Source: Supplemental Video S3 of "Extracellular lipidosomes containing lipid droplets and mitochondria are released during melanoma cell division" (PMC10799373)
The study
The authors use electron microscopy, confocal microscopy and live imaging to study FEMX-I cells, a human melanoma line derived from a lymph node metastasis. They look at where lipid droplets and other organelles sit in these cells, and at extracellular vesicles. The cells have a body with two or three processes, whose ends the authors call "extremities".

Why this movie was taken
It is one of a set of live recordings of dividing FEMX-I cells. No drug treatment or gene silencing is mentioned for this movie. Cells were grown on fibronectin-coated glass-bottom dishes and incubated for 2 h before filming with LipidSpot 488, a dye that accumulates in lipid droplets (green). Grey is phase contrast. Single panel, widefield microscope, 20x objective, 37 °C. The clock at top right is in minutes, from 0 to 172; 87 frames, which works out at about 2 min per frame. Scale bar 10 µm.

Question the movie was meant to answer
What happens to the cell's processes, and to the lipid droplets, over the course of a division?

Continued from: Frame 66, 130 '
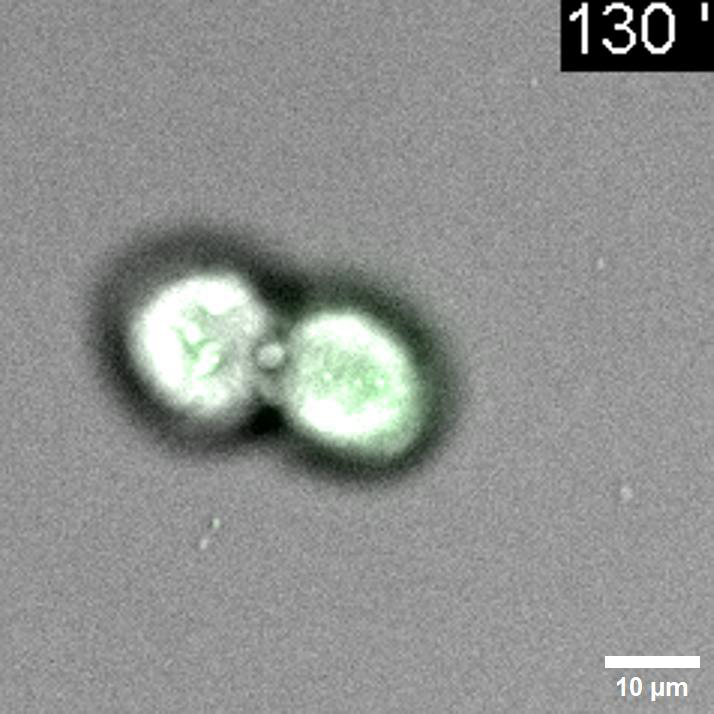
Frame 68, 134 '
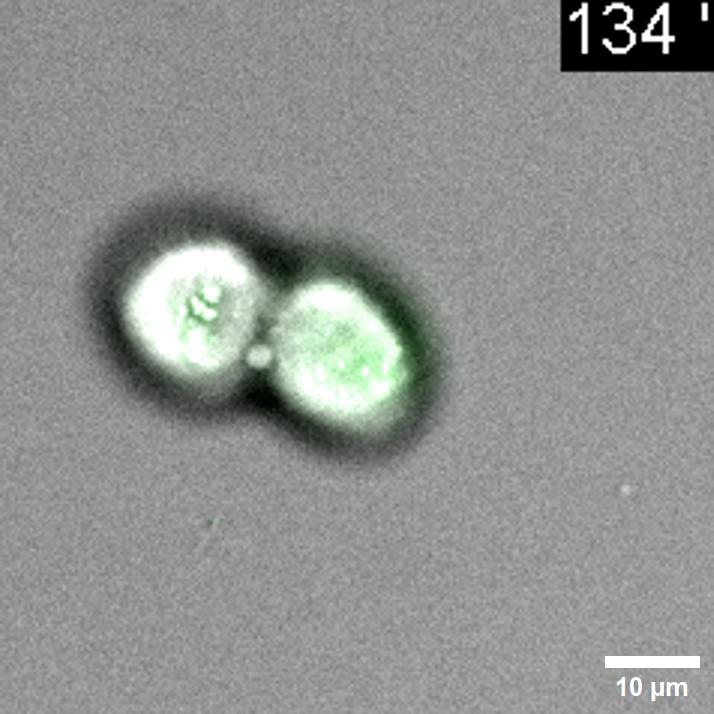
The daughters still move as one weakly anchored pair, so they probably remain linked by a bridge or direct contact. Both shift by about 1 µm at 132 minutes and further by 134, for net movements of roughly 3.5 and 3 µm, while their centres stay about 16 µm apart and the remnants hold their positions. Neither daughter leads the other, as expected of a mechanically coupled pair.

The bead moves only about 1 µm. It therefore goes from lying between the daughters to the side of their cleft, about 3 µm off the line joining their centres, while faint material still spans the gap beside it. This weakens the midbody reading further and favours a bleb or vesicle, perhaps touching the substrate.

The weakly labelled daughter's flattening does not progress, and no process regrows. In its sister, LipidSpot and a few discrete spots again concentrate toward the outer half, leaving the bridge-facing part paler. This restores some support for droplets staying near the old pole, though focus changes too.

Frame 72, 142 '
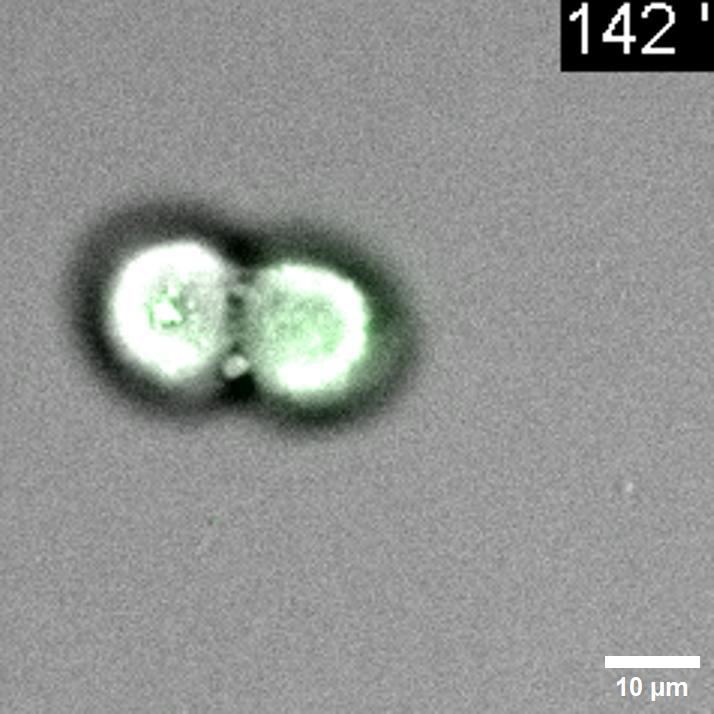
The daughters remain a linked, weakly anchored pair and draw slightly closer, probably through new contact as well as a surviving bridge. They drift about 3–4 µm together, their centres closing from about 16 to 15 µm, while the remnants on the fibronectin stay put. Their facing sides flatten and lose halo, as expected if the daughters are beginning to adhere or spread there. The more labelled daughter otherwise rounds up, and no process regrows.

By 140 minutes, faint material with a tiny spot spans the cleft on the side opposite the bead. This could be the bridge or a cell–cell contact, so abscission remains undecided. The bead now travels about 2.5 µm with the daughters and becomes two-lobed by 140, so my suggestion that it touched the substrate looks wrong; a bleb or vesicle attached to a daughter fits better.

LipidSpot remains stronger in the same daughter, but its discrete outer spots blur after 138, perhaps through focus. In its sister, dense refractile bodies cluster centrally. They could be droplets or parts of the reforming nucleus, such as condensed chromatin or nucleoli; the phase image is too bright there for their label to be read. So this daughter's droplets cannot be placed.

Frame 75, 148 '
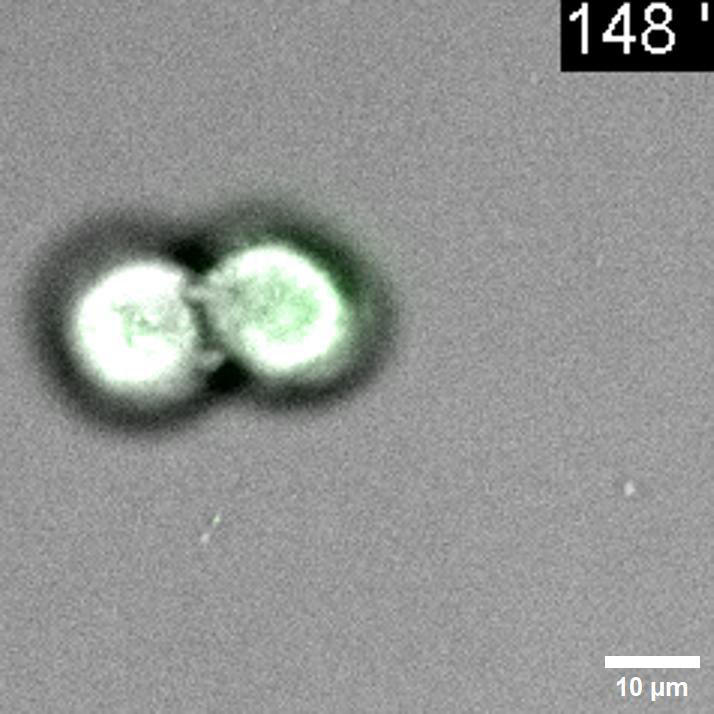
The daughters are still a coupled, weakly anchored pair, and their junction probably now holds them at two places. After little change by 144 minutes, both shift about 2 µm together. By 148 the pair also swings roughly 15–20° while its centres stay about 15–16 µm apart. The fibronectin remnants stay put, so this is movement of the cells themselves, probably driven by uneven cortical tension or patchy adhesion.

On the side of the cleft opposite the bead, the faint material thickens into a strand reaching both cells, and the more labelled daughter tapers toward it. This could be the intercellular bridge or a new cell–cell protrusion; abscission is still unproven. The bead loses its rounded shape, elongating across the cleft by 144, which suggests deformable membrane attached to the daughters.

LipidSpot remains unequal, and the sister's central refractile bodies blur, perhaps through focus. One remnant speck at the old droplet-poor tip carries LipidSpot throughout this interval, as it has since about 130 minutes. The same fibre was labelled as it retracted, so some lipid was probably left behind. No process has regrown.

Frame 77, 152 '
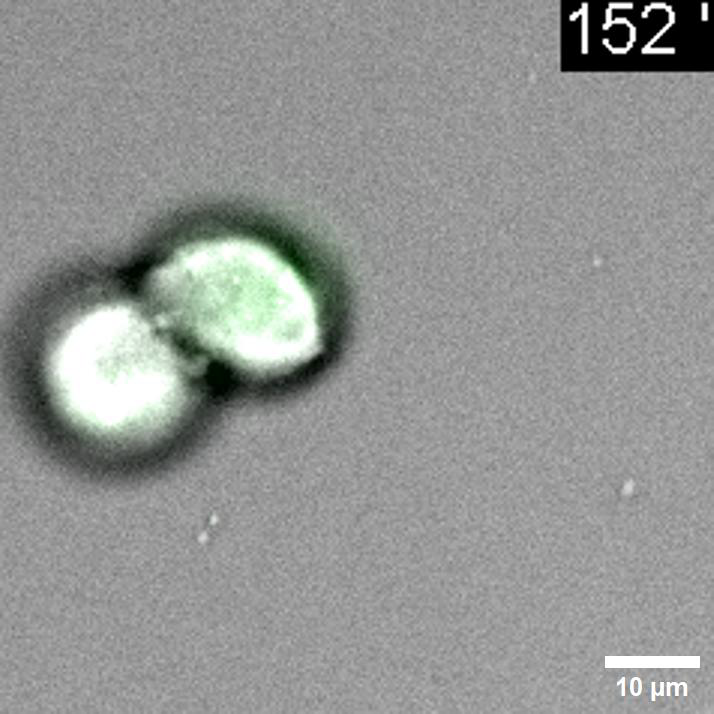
The more strongly labelled daughter is probably beginning to spread and regain polarity, so it may be leaving the rounded state before its sister. It lengthens from about 15 to 18 µm, and its interior loses halo and becomes granular, as expected if it is flattening. A sharp corner appears on its outer side at 150 minutes. By 152 this corner has moved less than the cell's centre, which suggests a local adhesion, perhaps the site of a future process. Passive stretching by its swinging sister is an alternative, and no slender process has formed.

The pair rotates about 20° with its centres still about 16 µm apart. Both contacts across the cleft persist, so the link holds and abscission remains unresolved.

In the elongating daughter, LipidSpot is now broader through the cell, with some near the new corner and less on its sister-facing end; this may reflect thinning rather than transport. The remnant speck's label drops below detection from 150 minutes. The specks' phase contrast strengthens at about the same time, so a change of focus explains this better than loss of lipid.

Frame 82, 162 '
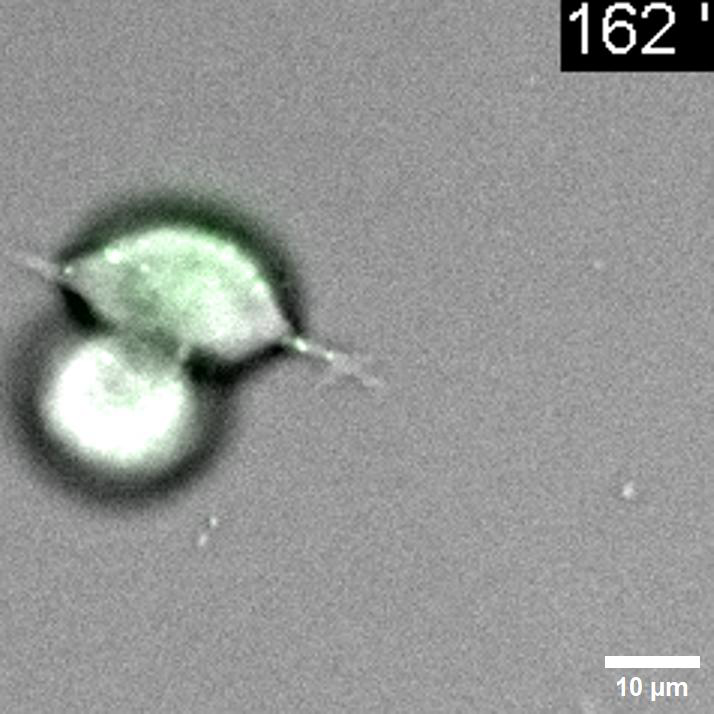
The more strongly labelled daughter has begun to rebuild an interphase shape, sending out two processes from opposite ends while its sister stays round. At the outer corner, a short splayed tip appears by 156 minutes and reaches about 10 µm from the body by 162. Most of this is real outgrowth: the forked tip advances onto fresh fibronectin, while the body also withdraws about 3 µm, lengthening the shaft. This supports my suggestion that the corner marked a future process. Actin-driven protrusion and new integrin adhesions probably lead, with microtubules following.

The second process develops from faint, fan-like protrusions beside the sister. Discrete LipidSpot spots lie in the first shaft and near the second's base by 160–162, so droplets probably begin entering processes within minutes. Most signal remains in the body, and 2-minute sampling cannot distinguish motor transport from bulk flow.

The daughters pivot about 30° with their centres still 15–16 µm apart, and their contact broadens. The bead is no longer distinct, and abscission remains unresolved.

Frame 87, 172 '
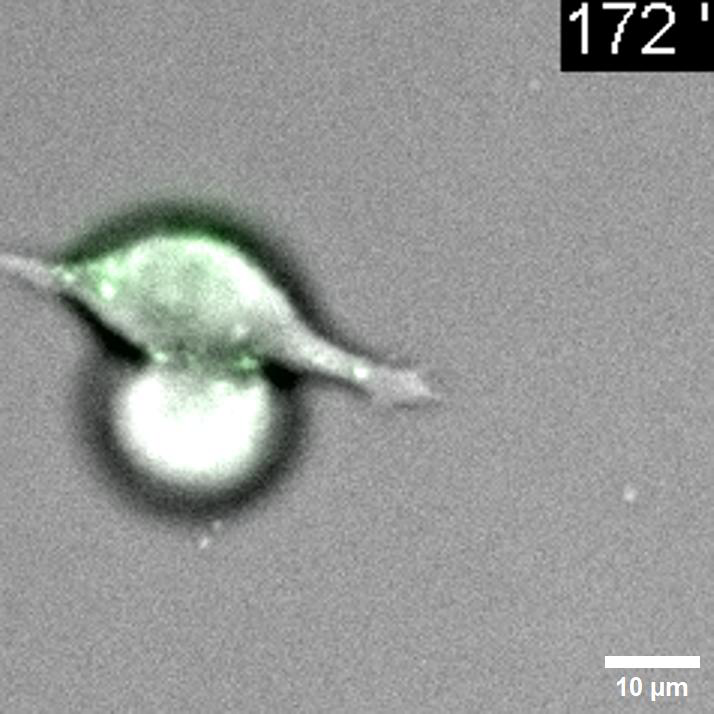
The more strongly labelled daughter is re-establishing a bipolar interphase shape, with its two processes growing unevenly. The outer process first consolidates: its shaft thickens into a tapered extension while its tip gains no ground through 170 minutes. It then advances about 6 µm by 172 and broadens, probably through an actin-driven burst after new adhesions formed. The opposite process shortens by 168 and re-extends thicker by 172, so early adhesions there are probably unstable.

LipidSpot-filled droplets move roughly 3 µm outward along the outer shaft and nearly reach its tip by 166–170. They then lag as the tip surges, so droplets seem to follow protrusion rather than lead it; motor transport remains a guess. Others gather near the opposite process's base and, by 170–172, along the daughters' contact, although their owner is unclear.

The sister stays round, swinging about 8 µm around its partner. The processes thus retract and regrow asynchronously, and droplets have only begun to repopulate them. Abscission is still unproven.

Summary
FEMX-I cells store lipid droplets at the ends of adherent processes, and division temporarily dismantles that arrangement. At 0 minutes LipidSpot fills two extremities and part of a third process. For about 50 minutes the body pulls against its processes while most droplets stay outside it. A dense, nucleolus-like body is visible at 0–2 and again at 44–52 minutes, whenever focus is sharp, so the nuclear envelope probably breaks down only as the cell rounds. By 64 minutes the processes have collapsed into the body, bringing the droplets with them, probably through cortical contraction and weakened adhesion. Thin tethers disappear by about 72 minutes. The droplets stay in two patches in the near-spherical cell, the larger shifting around its edge, until the cell elongates and furrows at 108–112 minutes, about 44 minutes after rounding. Both daughters carry LipidSpot, apparently unequally, and remain coupled. From about 150 minutes the more labelled daughter spreads, and by 172 it has two processes with a few droplets along or near them, while its sister is still round. Abscission was not seen.

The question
The processes are drawn in before cytokinesis, their droplets return to the body, and both daughters receive droplets. New processes then grow and begin to acquire droplets. The movie shows the first half clearly: droplets are outside at 0 and 44 minutes, entering at 54–64, and inside the rounded cell through 104. Inheritance is answered partly. Both daughters carry signal at 112 and 142, but the bright phase image hides label inside them, and halo and focus also prevent counting. Restoration is also partial: at 160–172 only one daughter has processes, droplets reach them sparsely, and one process leaves the field by 172. The movie does not reveal the transport mechanism or the exact time of mitotic entry, and this is one cell.

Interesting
The more LipidSpot-rich daughter spreads first. Droplet load, inherited adhesion machinery or chance contact with fibronectin could explain this. I am fairly sure of the asynchrony, but not of any link to lipid. Confocal volume measurements across many sister pairs, with droplet synthesis blocked, would test it.

The large droplet mass stays outside for about an hour, then enters as one body, moving about 10 µm in 4 minutes. Droplets may be held together by cytoskeleton or packed membrane and carried by the collapsing process. The compact movement is clear; its cause is a guess. Imaging tubulin, vimentin and actin together, with acute depolymerisation of each, could separate the possibilities.

Retracting processes leave specks that persist on fibronectin, as at 112 and 172 minutes. Two retracting threads carry LipidSpot at 54–64 minutes, and one remnant shows it again from 130 to 148. FEMX-I extremities that fail to retract fully can shed extracellular lipidosomes 2–6 µm across [PMC11776279]; here the droplet masses are recovered and only much smaller specks remain. Traces of lipid in them are likely, but whether they are sealed vesicles or adhesion remnants is uncertain. Membrane, integrin and tetraspanin labels followed by correlative electron microscopy would tell.

